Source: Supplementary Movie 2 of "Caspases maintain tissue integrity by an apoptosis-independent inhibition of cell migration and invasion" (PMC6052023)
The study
The authors expose Drosophila larvae to ionizing radiation and examine how epithelial cells of the wing imaginal disc behave when the activity of effector caspases (proteases best known for executing apoptosis) is strongly reduced.

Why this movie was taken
To watch living labelled cells in cultured discs. The disc is from a drice-/- larva, null for the main effector caspase, irradiated with 50 Gy and dissected 48 h later. It was cultured for 8 h and imaged by confocal microscopy for the last 6 h. Green is Venus, from the CD8-PARP-Venus (CPV) reporter driven by sal-Gal4, whose wing disc expression domain is the pouch. The field is proximal to the pouch. Single panel; unlabelled tissue is dark. Each stack has 32 sections of 3 µm and took 14 min; the methods give 'every 20 min', 11 cycles (probably about 34 min per cycle). No clock is printed. The file has more distinct frames than cycles, so the sequence may repeat (unsure). Scale bar 50 µm.

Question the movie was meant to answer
What, if anything, do the shapes, outlines and positions of the Venus-labelled cells do over time?

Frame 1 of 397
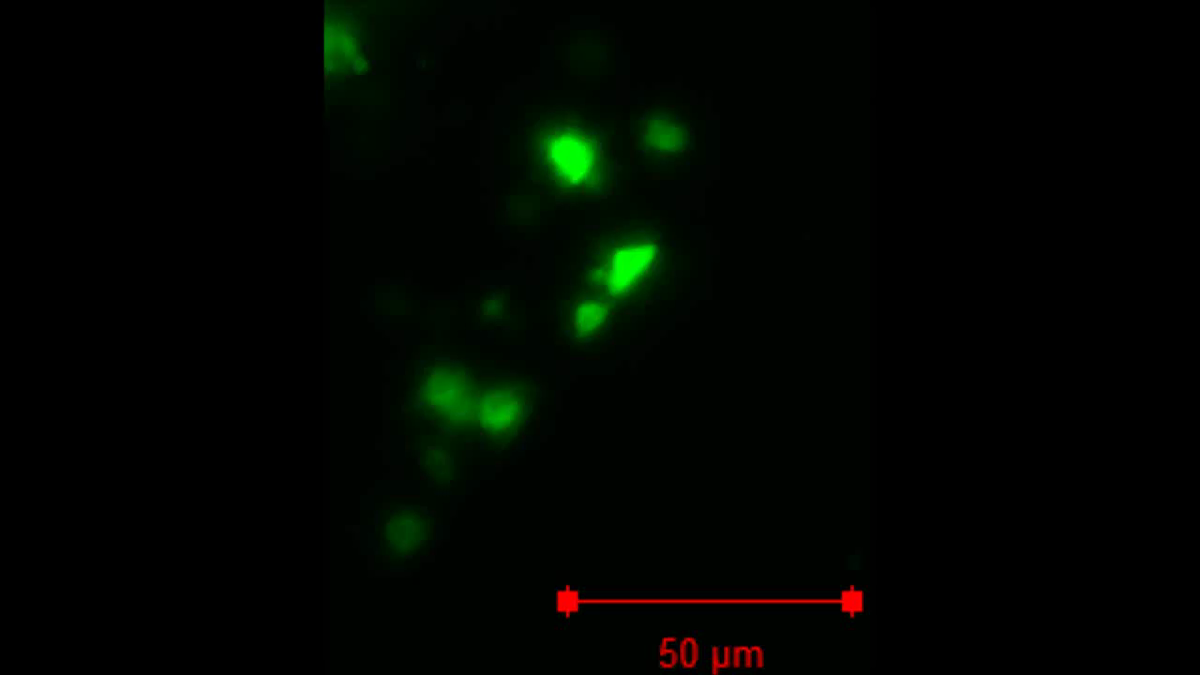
The wing imaginal disc is a folded epithelial sac whose columnar cells are held in place by apical junctions and a basal lamina; its pouch will form the wing blade. Normally, 50 Gy would drive many of these cells through p53 and the initiator caspase Dronc into Drice-mediated apoptosis, followed by fragmentation and clearance. Without Drice, damaged cells can survive with upstream death signalling still active. In other disc studies, "undead" cells keep Dronc active, accumulate F-actin and sustain JNK signalling [PMC9754590], and JNK can promote cell migration in wing epithelia [PMC6377636]. The other apoptotic effector, Dcp-1, is still present here and may act weakly. The movie asks what such survivors do.

About ten Venus-positive cells or small clusters lie scattered proximal to the pouch, separated by unlabelled tissue, with part of a larger labelled mass at the edge of the field. Because sal-Gal4 normally drives expression in the pouch, the scattered cells may have left it, though ectopic or persisting expression is possible and one frame cannot decide. Venus reports driver expression, not caspase cleavage. Most labelled cells are compact and rounded, roughly 7–10 µm across, but one is wedge-shaped with a pointed end and a small side protrusion or adjoining fragment, close to a smaller tapered cell. That asymmetry would suit a polarized, motile cell, but also one squeezed between neighbours; movement has yet to be shown.

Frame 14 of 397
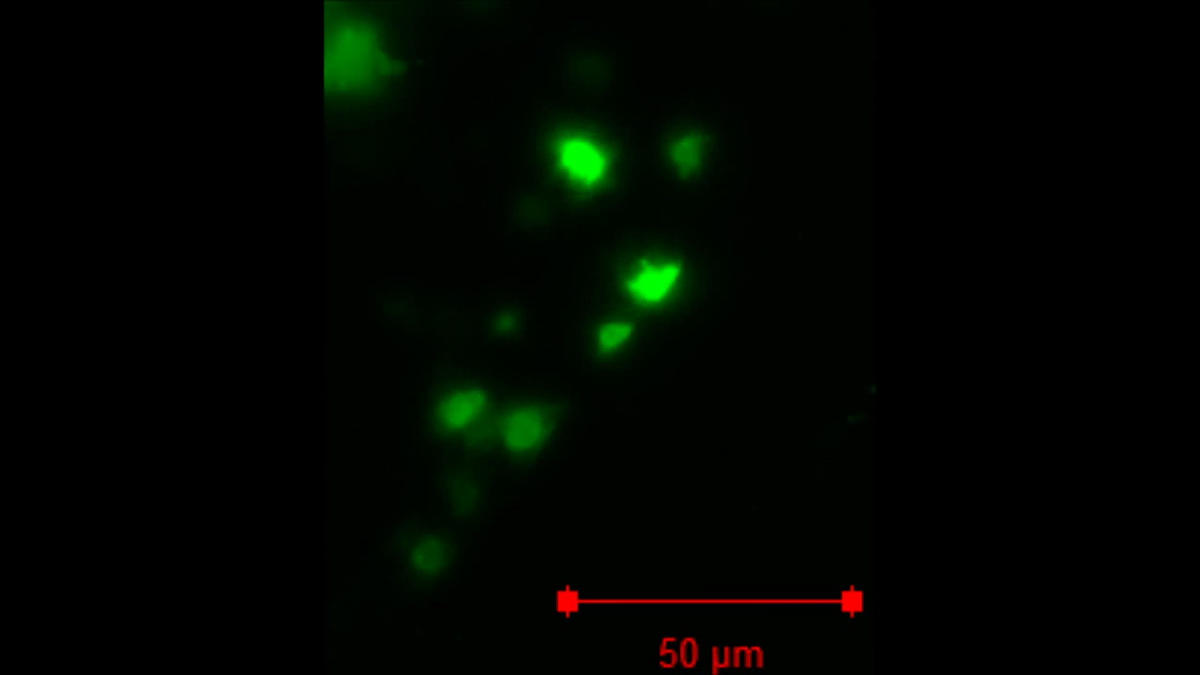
The labelled survivors are changing shape individually, which suggests an active cortex and membrane in cells that a functional Drice would probably have dismantled. The wedge-shaped cell no longer shows its side protrusion or adjoining fragment and now has a notched edge with short projections, while its smaller neighbour has sharpened into a triangle. One rounded cell beyond them has become angular, and one of the close pair has a faint pointed extension. The change appears as a single step, so it probably spans one imaging cycle, slow enough for actin-driven protrusion and retraction, though squeezing by unlabelled neighbours or a changed focal level could contribute.

Migration is not yet shown: most cells shift the same way by about 3–6 µm, as expected if the disc drifted or deformed. The brightest cell and two dim cells beside it move only about 2–3 µm, so a whole region lags together, which suits uneven stretching of the tissue better than crawling. The large labelled mass advances about 6 µm into the field, led by a short projection, no farther than the fastest cells, and so may simply be carried there. None visibly fragments into apoptotic bodies.

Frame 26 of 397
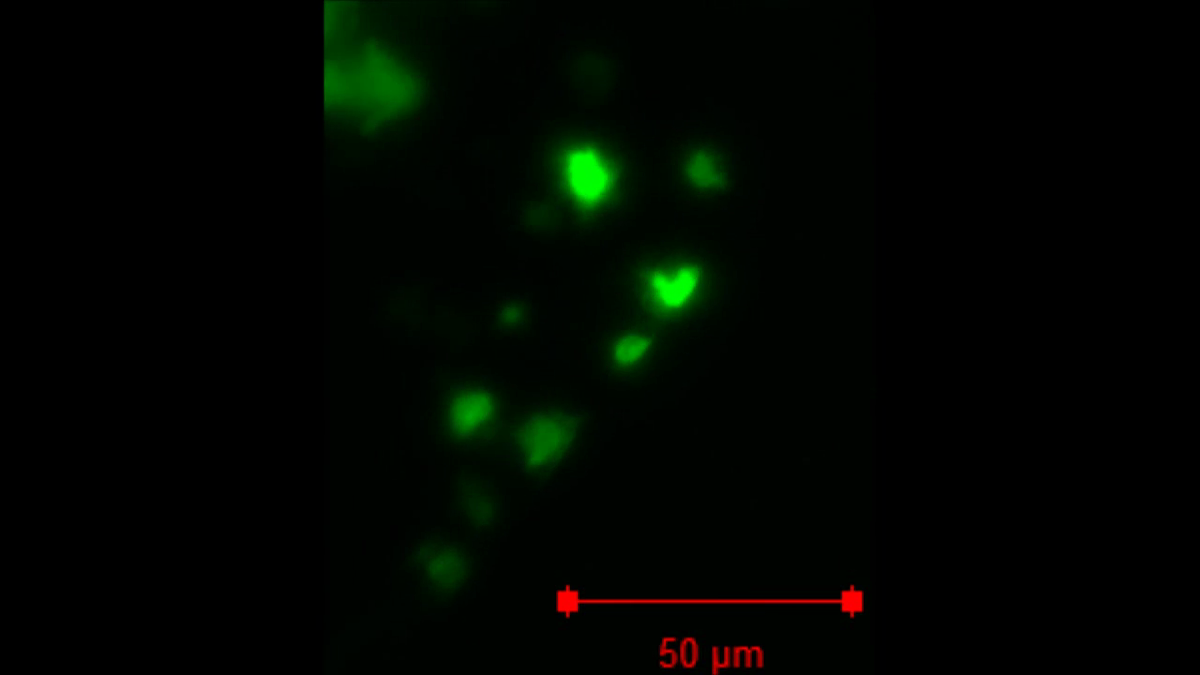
The labelled cells keep remodelling, and slight differences in their movement now emerge, though directed migration is still unproven. The notched cell deepens its notch into two blunt lobes, which could be paired protrusions, a fold around an unlabelled neighbour or a dividing cell; nothing separates it into two. Its smaller neighbour loses one corner but keeps a point facing it, and the dim cell beside the brightest one, on the side away from the large labelled mass, loses one projection while showing another elsewhere. Such turnover suggests probing by a dynamic actin cortex rather than a stable leading edge.

Most cells share a shift of roughly 3–4 µm, probably tissue drift or deformation. Yet the close pair separates by about 2 µm, one member becoming a broad, cornered cell as the dim signal between them fades, and a small dim cell moves partly against the common shift. Crawling could produce this, as could uneven stretching or changed focal depth. The large labelled mass extends farther into the field with new pointed edges, but may mostly be carried there.

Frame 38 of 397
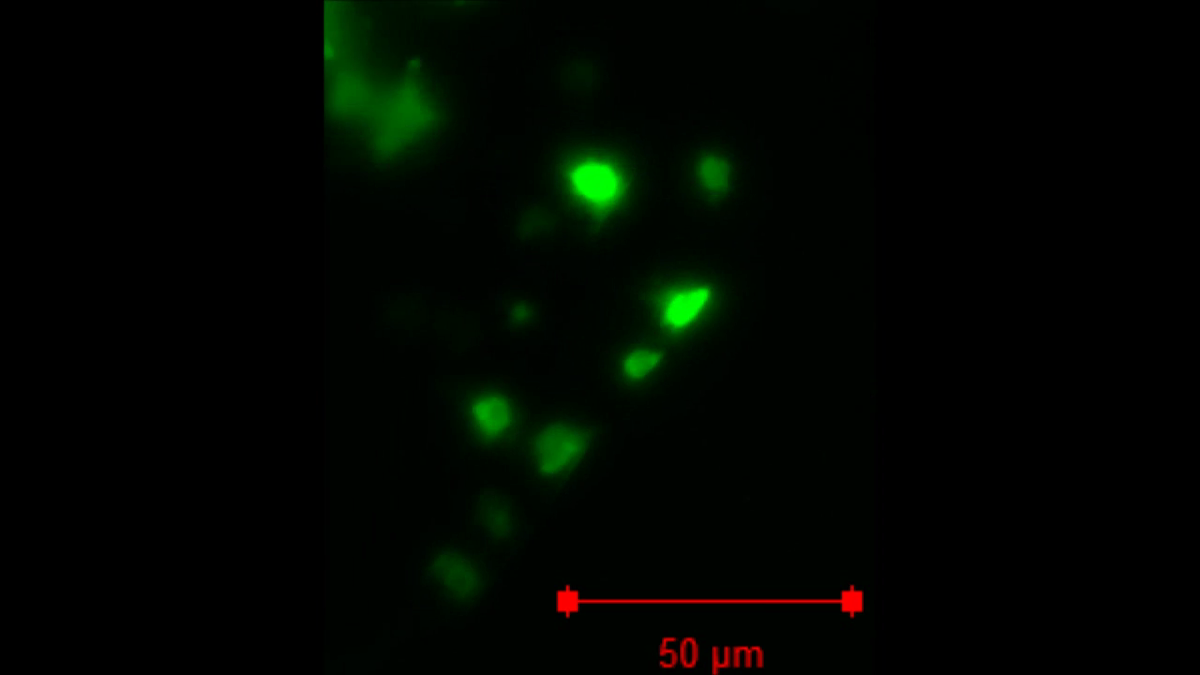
The survivors keep turning over their protrusions. The notched cell loses one lobe and becomes a single wedge with a tapered end. Because no second labelled body appears, the two lobes probably weren't a division, and protrusion and retraction fit better, though a shifted fold or focal level remains possible. The brightest cell broadens and shows a faint tapered tail, and the dim cell beside it loses its corner projection. The smaller tapered neighbour keeps its point, so polarity may last longer in some cells than in others.

Positions change unevenly. The former notched cell moves about 4 µm, its tip and base together, against about 2 µm for the brightest cell, so shape change alone doesn't explain it. Its smaller neighbour moves the same way by about 3 µm, however, so local tissue stretching could carry both. The close pair stays roughly 13–15 µm apart, so nothing yet shows a sustained departure. The clearest advance is at the large labelled mass: its leading part moves about 6 µm, farther than any isolated cell, and becomes a distinct lobe with a small projection, joined to the rest by a slightly dimmer bridge. It could be a cell or small group pushing out, or tissue unfolding into view; nothing visibly detaches.

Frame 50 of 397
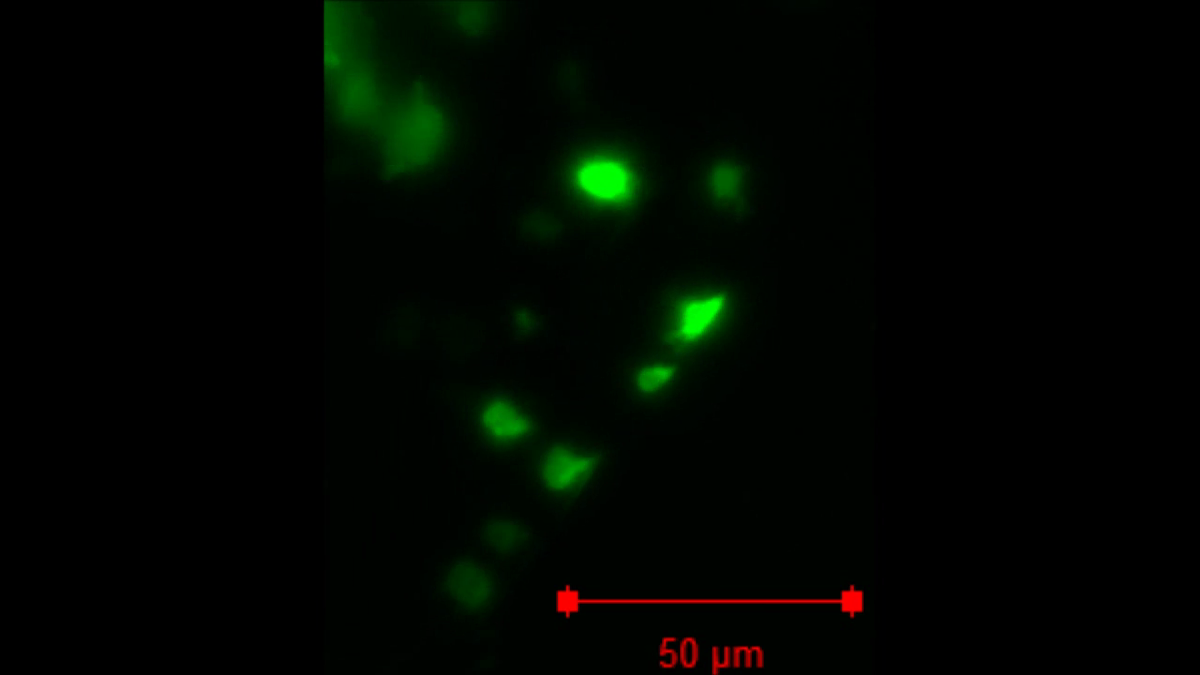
The labelled survivors keep their polarity while remodelling their margins. The former notched cell and its smaller neighbour retain tips pointing the same way, and one member of the close pair narrows into a similarly directed, sharper point. Its partner changes from angular to tapered, pointing toward it. The former notched cell also extends a short, ragged projection at its opposite end, toward the smaller neighbour, whereas the brightest cell loses its tail and rounds up. Lasting tips alongside short-lived projections suggest actin-driven polarity, but their alignment could also come from stretching or packing along a shared tissue axis.

Their displacement argues against interpreting the tips as leading edges: cells shift about 1.5–4 µm at a steep angle to most tips. The brightest cell and a nearby dim one both move only about 1.5 µm, while cells on the opposite side of the group move about 3–4 µm. This regional pattern favours uneven tissue deformation. The leading lobe of the large mass also moves about 4 µm, but the labelled tissue just behind it moves less than 2 µm, and the signal joining them falls to about three-fifths of either's brightness. The lobe is therefore beginning to part from the mass, by crawling or by being drawn off with the tissue. Another labelled cell enters beside the mass, probably carried in by that shift.

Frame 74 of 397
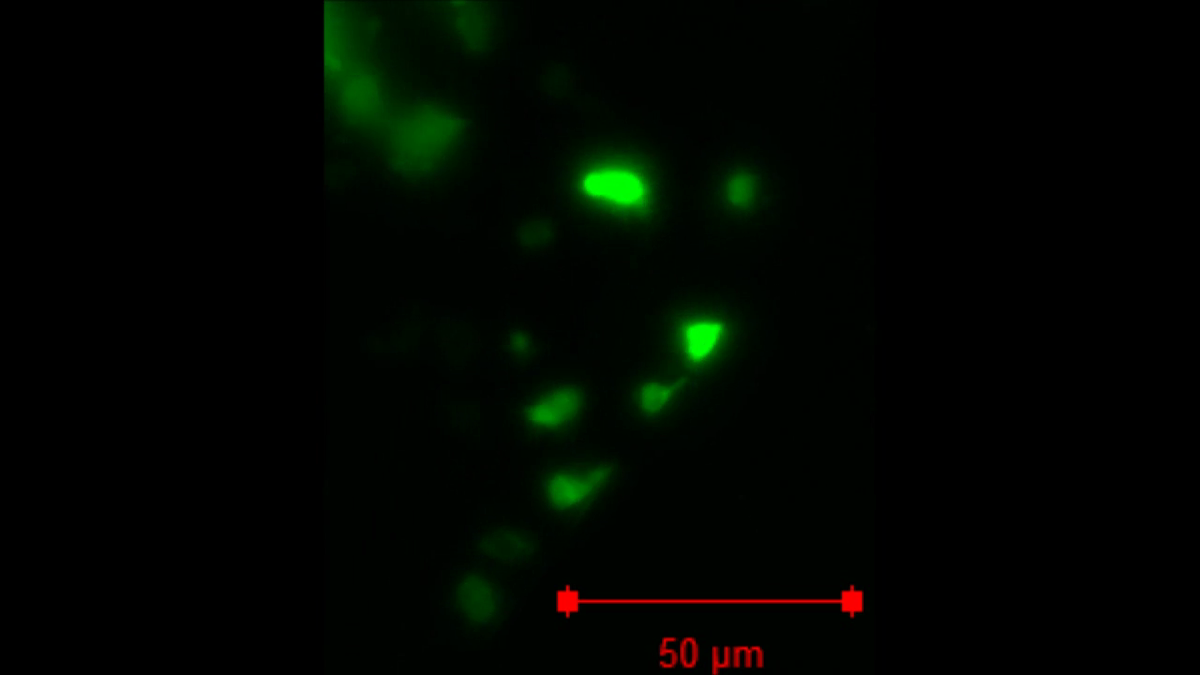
One labelled survivor now behaves like a migrating cell. The member of the close pair lying farther from the wedge-shaped cell travels about 9 µm in two steps, while its partner and other nearby cells shift about 3–4 µm in a different direction. Its shape turns over as it moves: its old point disappears, its outline becomes irregular, then it elongates roughly along its path relative to those neighbours, with a broad front and tapered rear. An actin-driven front with contraction behind would fit, at roughly 8 µm/h if cycles last 34 min. Uneven tissue deformation, favoured earlier, does not easily explain this cell, though active neighbours could still push it.

Other cells extend processes while shifting only modestly. The partner's taper lengthens, and the small neighbour rounds up, then sends a thin process about 4–5 µm toward the wedge-shaped cell, which loses its own rear projection. Points can thus disappear and re-form along the same axis, suggesting a persistent polarity or guidance cue. None fragments.

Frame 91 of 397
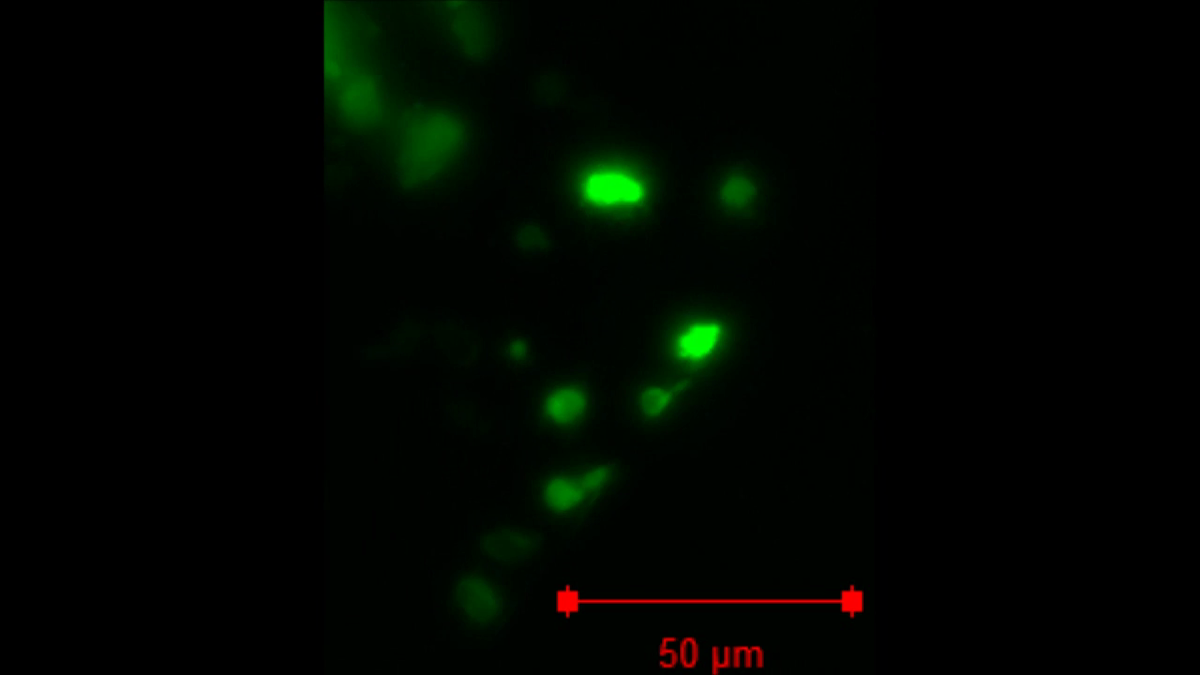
The migrating survivor appears to complete a step by pulling in its rear and then rounding up. Its tapered back disappears and moves up about 3 µm while its front stays almost in place, so its centre advances only about 2 µm, roughly toward the small neighbour. Neighbouring cells mostly shift 1 µm or less, in a different direction. Rear contraction, probably by actomyosin, after frontal extension would suit intermittent crawling, although tilting through depth could also shorten its profile.

Its partner's taper becomes a swollen process joined to the round body by a narrower neck. Cytoplasm may be moving into the process, but an overlapping labelled cell or early division remains possible; nothing has separated. The small neighbour keeps its thin process through this cycle, so that process outlasts many earlier projections, yet its body scarcely moves: extension need not produce travel. The wedge-shaped cell keeps its tip while its opposite edge broadens and becomes ragged, consistent with renewed protrusion there. No labelled cell visibly breaks into apoptotic fragments.

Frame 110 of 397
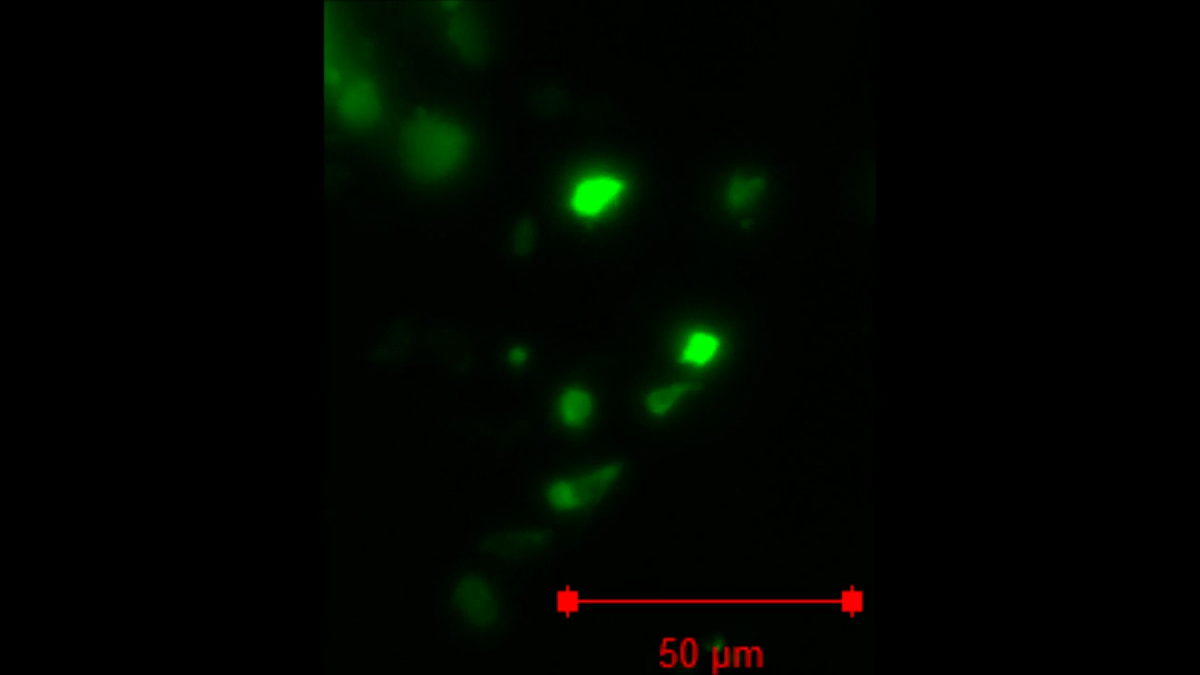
The polarized survivors are lengthening, though only one clearly draws its cell body into its process. The small neighbour's round body narrows and flows into its thin process, making a teardrop whose rear and tip both advance about 1.5 µm. The partner's neck widens into a dim web, giving a tapered outline roughly 16 µm long, but the signal between body and process dips further, from about 90% to 80% of the process's brightness, so one stretching cell and two overlapping labelled cells both remain possible. The dim cell beyond it also stretches, to about 12 µm. Protrusion followed by rear contraction, probably driven by actomyosin, would fit the small neighbour, though modest travel still allows passive stretching. The former migrant nearly pauses, moving about 1.5 µm.

The brightest cell now shifts about 3 µm over two steps toward the lobe that is parting from the large labelled mass, blunt side first with its taper trailing, while the labelled cell on its other side moves about 1 µm the opposite way. Movement is therefore not uniformly away from that mass.

A lumpy labelled body appears beyond the partner for one cycle, then is replaced by a few specks about 20 µm farther off, at the field edge. It was probably not anchored in the epithelium: perhaps a loose cell, cell debris, or a blood cell carrying debris. The dim cell on the brightest cell's far side becomes notched beside a tiny spot, possibly a shed fragment or an out-of-plane process.

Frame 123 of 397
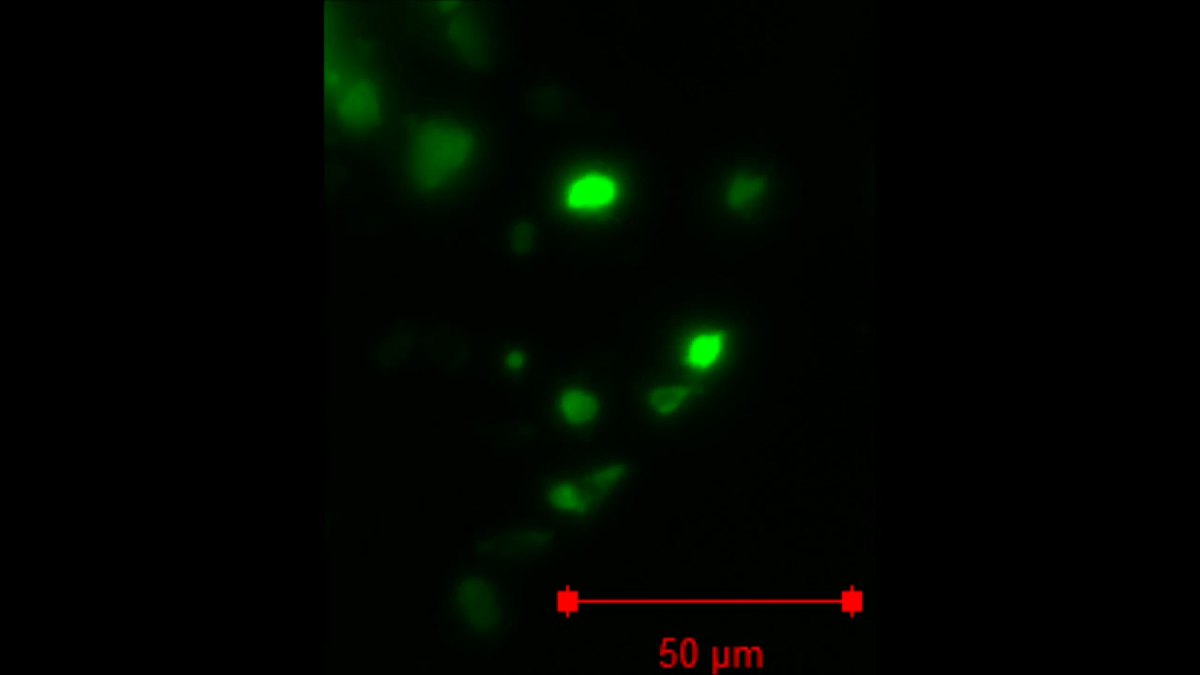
The survivors reshape more than they travel over this single step. The tapered partner dims between its rounded body and its process, leaving two brighter ends joined by signal about three-fifths as bright as the process. The process may be stretching, its middle may have left the focal plane, or two labelled cells may overlap. Its tip still advances about 1 µm.

The wedge-shaped cell sharpens a point on the side away from its small neighbour, along the axis its earlier tip shared with the others, which supports persistent polarity or a common packing axis. The small neighbour shortens and thickens, as if contracting, and the former migrant barely moves.

The lobe at the front of the large labelled mass now looks like a separate angular body about 11 µm across. The signal linking it to the mass falls to about a quarter of either's brightness, and it shifts almost 2 µm, partly toward the brightest cell, while the labelled tissue it came from hardly moves. This suits a cell or small group crawling off or being pulled off, although overlap in depth could have hidden an earlier gap. The brightest cell retracts its trailing taper and rounds up, advancing about 1 µm, so the gap between them narrows. The dim cell on its far side loses its notch and the tiny spot nearly vanishes, slightly favouring an out-of-plane process over a stable shed fragment.

